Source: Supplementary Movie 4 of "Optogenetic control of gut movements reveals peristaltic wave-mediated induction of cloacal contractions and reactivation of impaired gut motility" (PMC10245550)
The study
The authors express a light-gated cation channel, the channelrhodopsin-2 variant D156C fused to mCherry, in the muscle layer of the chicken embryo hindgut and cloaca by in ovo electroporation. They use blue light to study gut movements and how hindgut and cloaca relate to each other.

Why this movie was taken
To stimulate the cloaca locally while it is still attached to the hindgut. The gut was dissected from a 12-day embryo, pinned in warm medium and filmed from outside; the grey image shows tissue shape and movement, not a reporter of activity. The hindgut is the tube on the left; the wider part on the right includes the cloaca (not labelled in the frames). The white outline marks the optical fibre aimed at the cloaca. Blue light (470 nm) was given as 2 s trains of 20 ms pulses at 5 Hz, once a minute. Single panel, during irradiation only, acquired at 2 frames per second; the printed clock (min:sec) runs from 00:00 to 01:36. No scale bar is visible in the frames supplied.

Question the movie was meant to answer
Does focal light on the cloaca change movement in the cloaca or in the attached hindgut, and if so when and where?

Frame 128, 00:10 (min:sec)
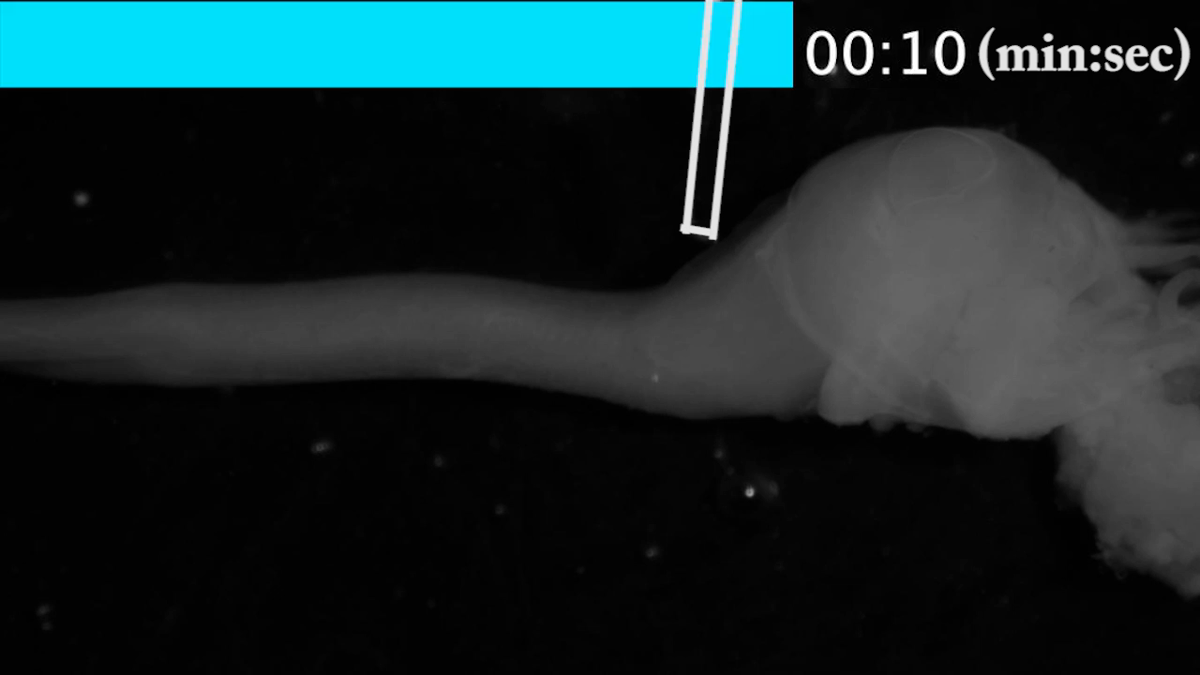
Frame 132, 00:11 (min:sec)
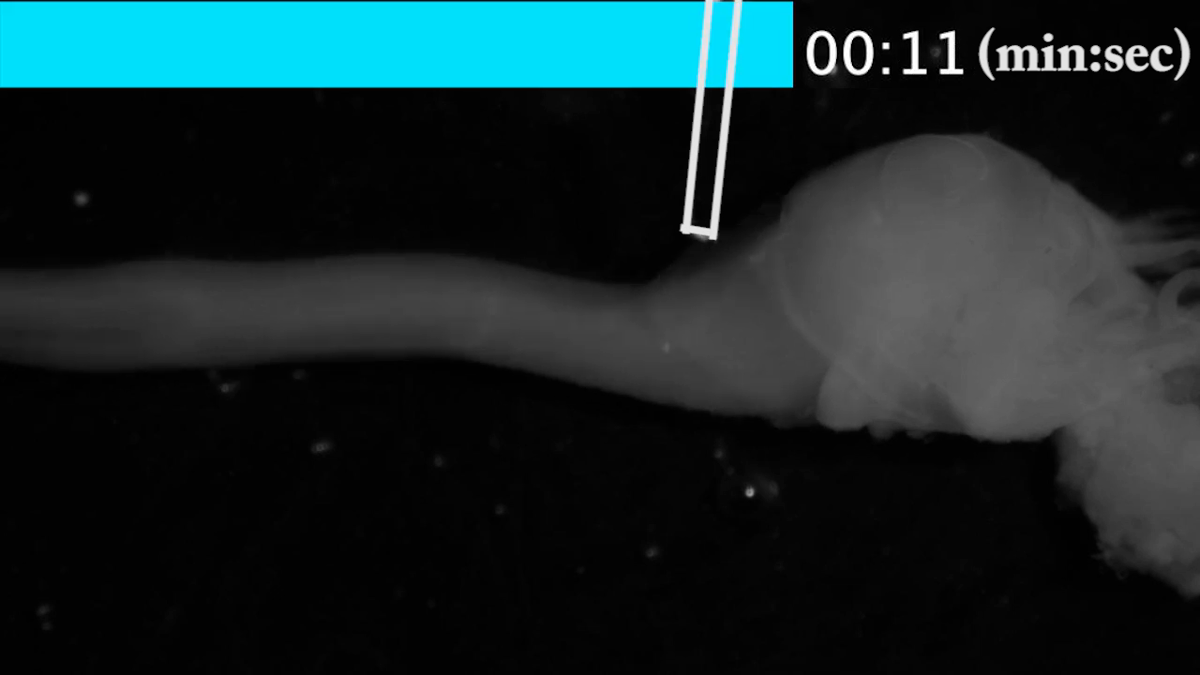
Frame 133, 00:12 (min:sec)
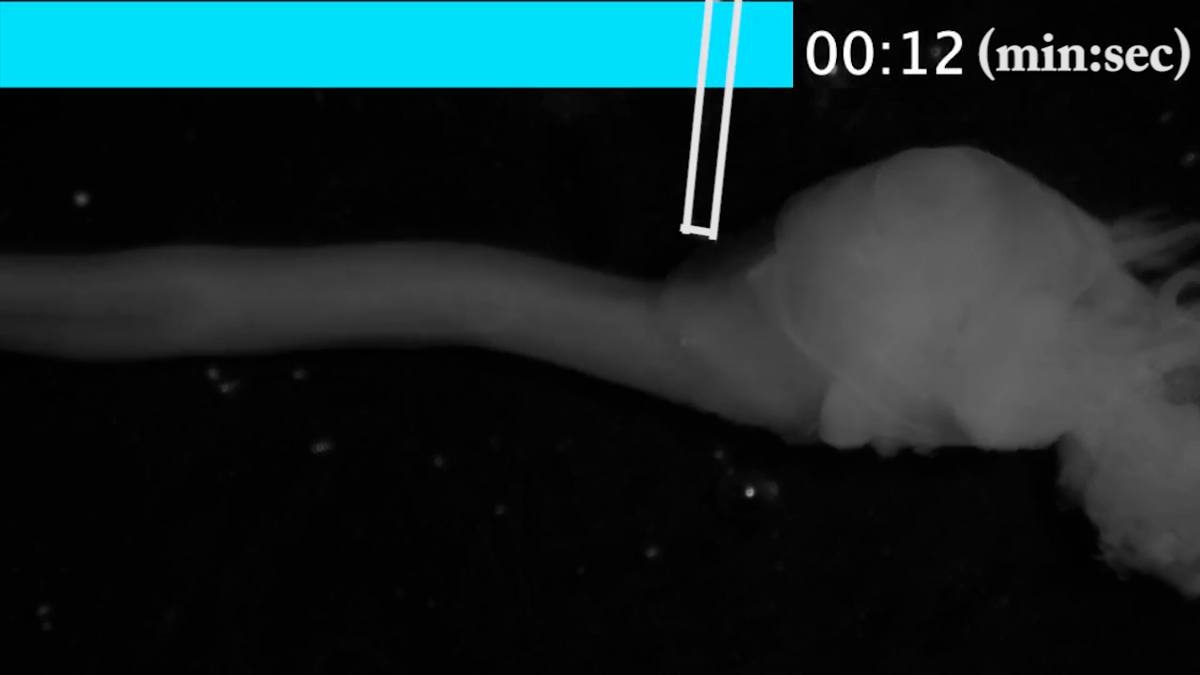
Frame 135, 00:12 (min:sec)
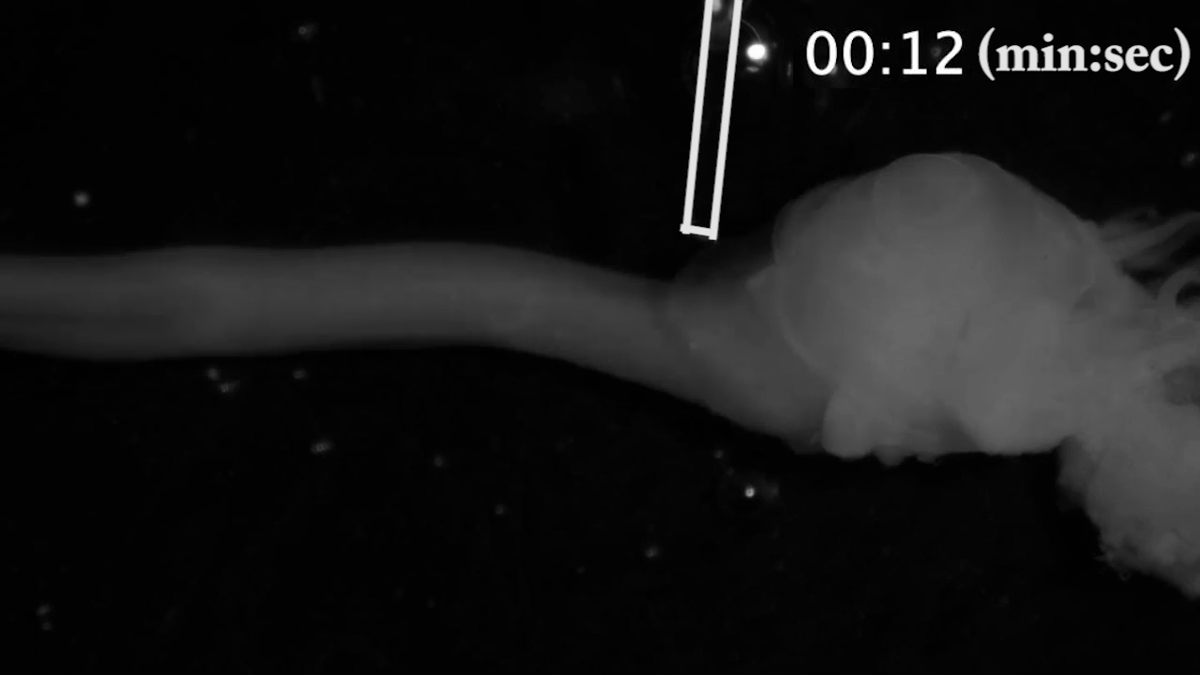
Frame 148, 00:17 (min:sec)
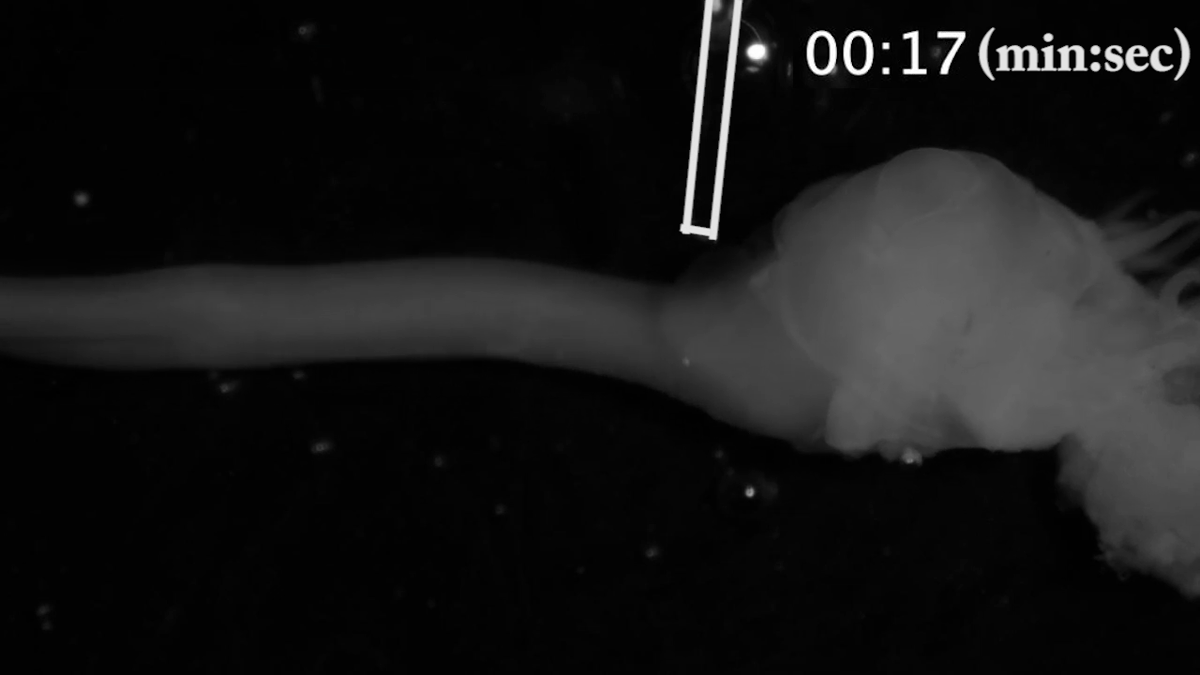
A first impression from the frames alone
Excitation at the cloaca stays local: the neck contracts twice and pulls the hindgut, but no peristaltic ring enters the hindgut. Seen: after each irradiation bar the neck shortens abruptly. The hindgut lifts and slides with it almost as one piece, its middle nearly constant in width, and no ring appears up to about 58 s after the first train or 24 s after the second. Known: embryonic gut muscle is electrically coupled, and notes citing earlier work say cloacal contraction usually follows a hindgut wave. Inference: coupling may be effectively one-way (hindgut to cloaca), with weak junctions, a source-sink mismatch or missing pacemaker drive blocking the reverse direction. The hindgut also made no spontaneous wave, so low excitability of this tube is a rival explanation.

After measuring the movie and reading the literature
Lighting the cloaca tugs the hindgut, no wave
In one chick embryo gut whose muscle carries a light-gated channel, two blue flashes at the cloaca each made its neck contract and tug the hindgut, but no detectable peristaltic wave ran back into the hindgut, which is the result the source paper itself reports and plots.

The chick cloaca normally contracts when a peristaltic wave reaches the end of the hindgut. This movie asks the reverse: if light makes the cloaca contract, does excitation run back?

What cannot be tested here comes first. The movie is bright-field, one specimen, two trains. It cannot tell weak junctions, source-sink mismatch, absent pacemaker drive and low excitability apart.

The observation holds in 2 of 2 trains. Nothing moves until about 1.3 s after each bar begins; then the whole hindgut lifts within one file frame while the neck narrows by 18-33 px. Backward tracking shows the tube displaced toward the cloaca without a progressive lag, though local strain is not resolved. 'Nearly constant' width needs correcting: the middle narrows by up to about 8 px of 90, mostly as one standing change, as a tube under tension would (inference).

The null result was tested against a positive control. In Movie 3, where light falls on the mid-hindgut, the measurement finds a wave in 3 of 3 trains at about 60 px/s with coherence 0.92-0.97. In Movie 4 coherence at that speed in the retrograde direction is 0.13-0.27 over x=360-640. Synthetic rings of 3 px or more added to Movie 4 were recovered in 4 of 4 placements, 2 px in 1 of 4. A fainter ring could be missed. One measurement goes the other way: between x=400 and 280 the narrowing peaks later toward the left in both trains. It fades, has no continuity with the neck, and fits two overlapping standing changes, so I do not count it as a wave; it lowers confidence slightly.

The interpretation is partly supported. Local contraction with passive pull is well supported. One-way coupling is the authors' conclusion from eight specimens: 65% of trains evoke cloacal contractions, and hindgut waves follow these with median 0%, mean 6.3%. By my reading of Fig. 3C, 2 of 8 specimens lie above zero, so the block is not absolute. Low posterior excitability stays open, since an intrinsic wave in this specimen's kymograph fades part-way, as does stimulus geometry, with the fibre at the hindgut-facing edge and mosaic expression.

The source paper states the finding in Results and Discussion and plots this movie in Fig. 3A. The 2022 paper from the same group already described the pull. The finding is real but already reported. A useful follow-up would step the fibre across the junction and raise the stimulus under calcium imaging, to learn whether this is a threshold effect.

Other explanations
The causes below may overlap and do not sum to 1.
(a) Low excitability of this posterior hindgut (0.3). For: no spontaneous wave in the movie, and the one intrinsic wave group in Fig. 3A fades part-way. Against: that group shows the anterior tube conducts, and another D156C hindgut conducts both ways (Movie 3, 3 of 3 trains). Untested for this segment.
(b) Stimulus or expression geometry (0.35 as a contributor). For: the fibre tip sits at the hindgut-facing edge of the cloaca and mCherry is mosaic. Against: the light is enough to contract the cloaca in 2 of 2 trains. Untested: fibre not stepped.
(c) A weak or short retrograde wave hidden by the pull (0.07). For: leftward lag at x=400-280. Against: no continuity from the neck, standing-mode fit, detector recovers rings of 3 px or more.
(d) Active longitudinal hindgut contraction rather than passive pull (0.1). For: strain not resolved. Against: simultaneous displacement toward the cloaca; the 2022 paper shows such pulls vanish when the cloaca is cut off.
(e) Light or heat effect without the channel (0.05). Against: mCherry and wild-type ChR2 guts, 0 evoked waves in n=6 each with hindgut light. No such control is shown for cloacal light on an attached gut.
(f) Refractory hindgut (0.03). Against: no wave in the 10 s before train 1 or between trains.

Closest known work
PMC10245550 (source, opened): the same movie, observation and one-way conclusion. Left as new: only a width-based wave test with a stated detection limit for two trains, and the remark that Fig. 3C is not all-or-none. PMC8874353 (Shikaya 2022, opened in part): 95.7% of horizontal lines (cloacal pulls) are coupled to the end of slanted lines, and pulls vanish when the cloaca is cut off (n=5); differs in having no direct cloacal stimulation. PMC8039938 (mouse stomach, opened at keyword passages): channelrhodopsin in smooth muscle drives gastric contraction; different organ, no test of direction across a junction in the passages read. PMC5319669, PMC12373395, PMC11903454: openings only, not opened. A search for one-way or source-sink block in gut found no match.

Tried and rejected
Direct texture matching from rest to contracted frames failed (correlation about 0.4-0.55, erratic shifts) because the gut rolls and blurs; replaced by backward tracking, still imperfect. The first Movie 3 width crop clipped the tube; redone in a check. Luminal reflux as the cause of left-end widening: not supported, seams turn into view. Dark border line as a starting ring: it does not travel. Leftward lag at x=400-280 as a retrograde wave: tested by slant-stack and mode count, not supported but not wholly excluded.

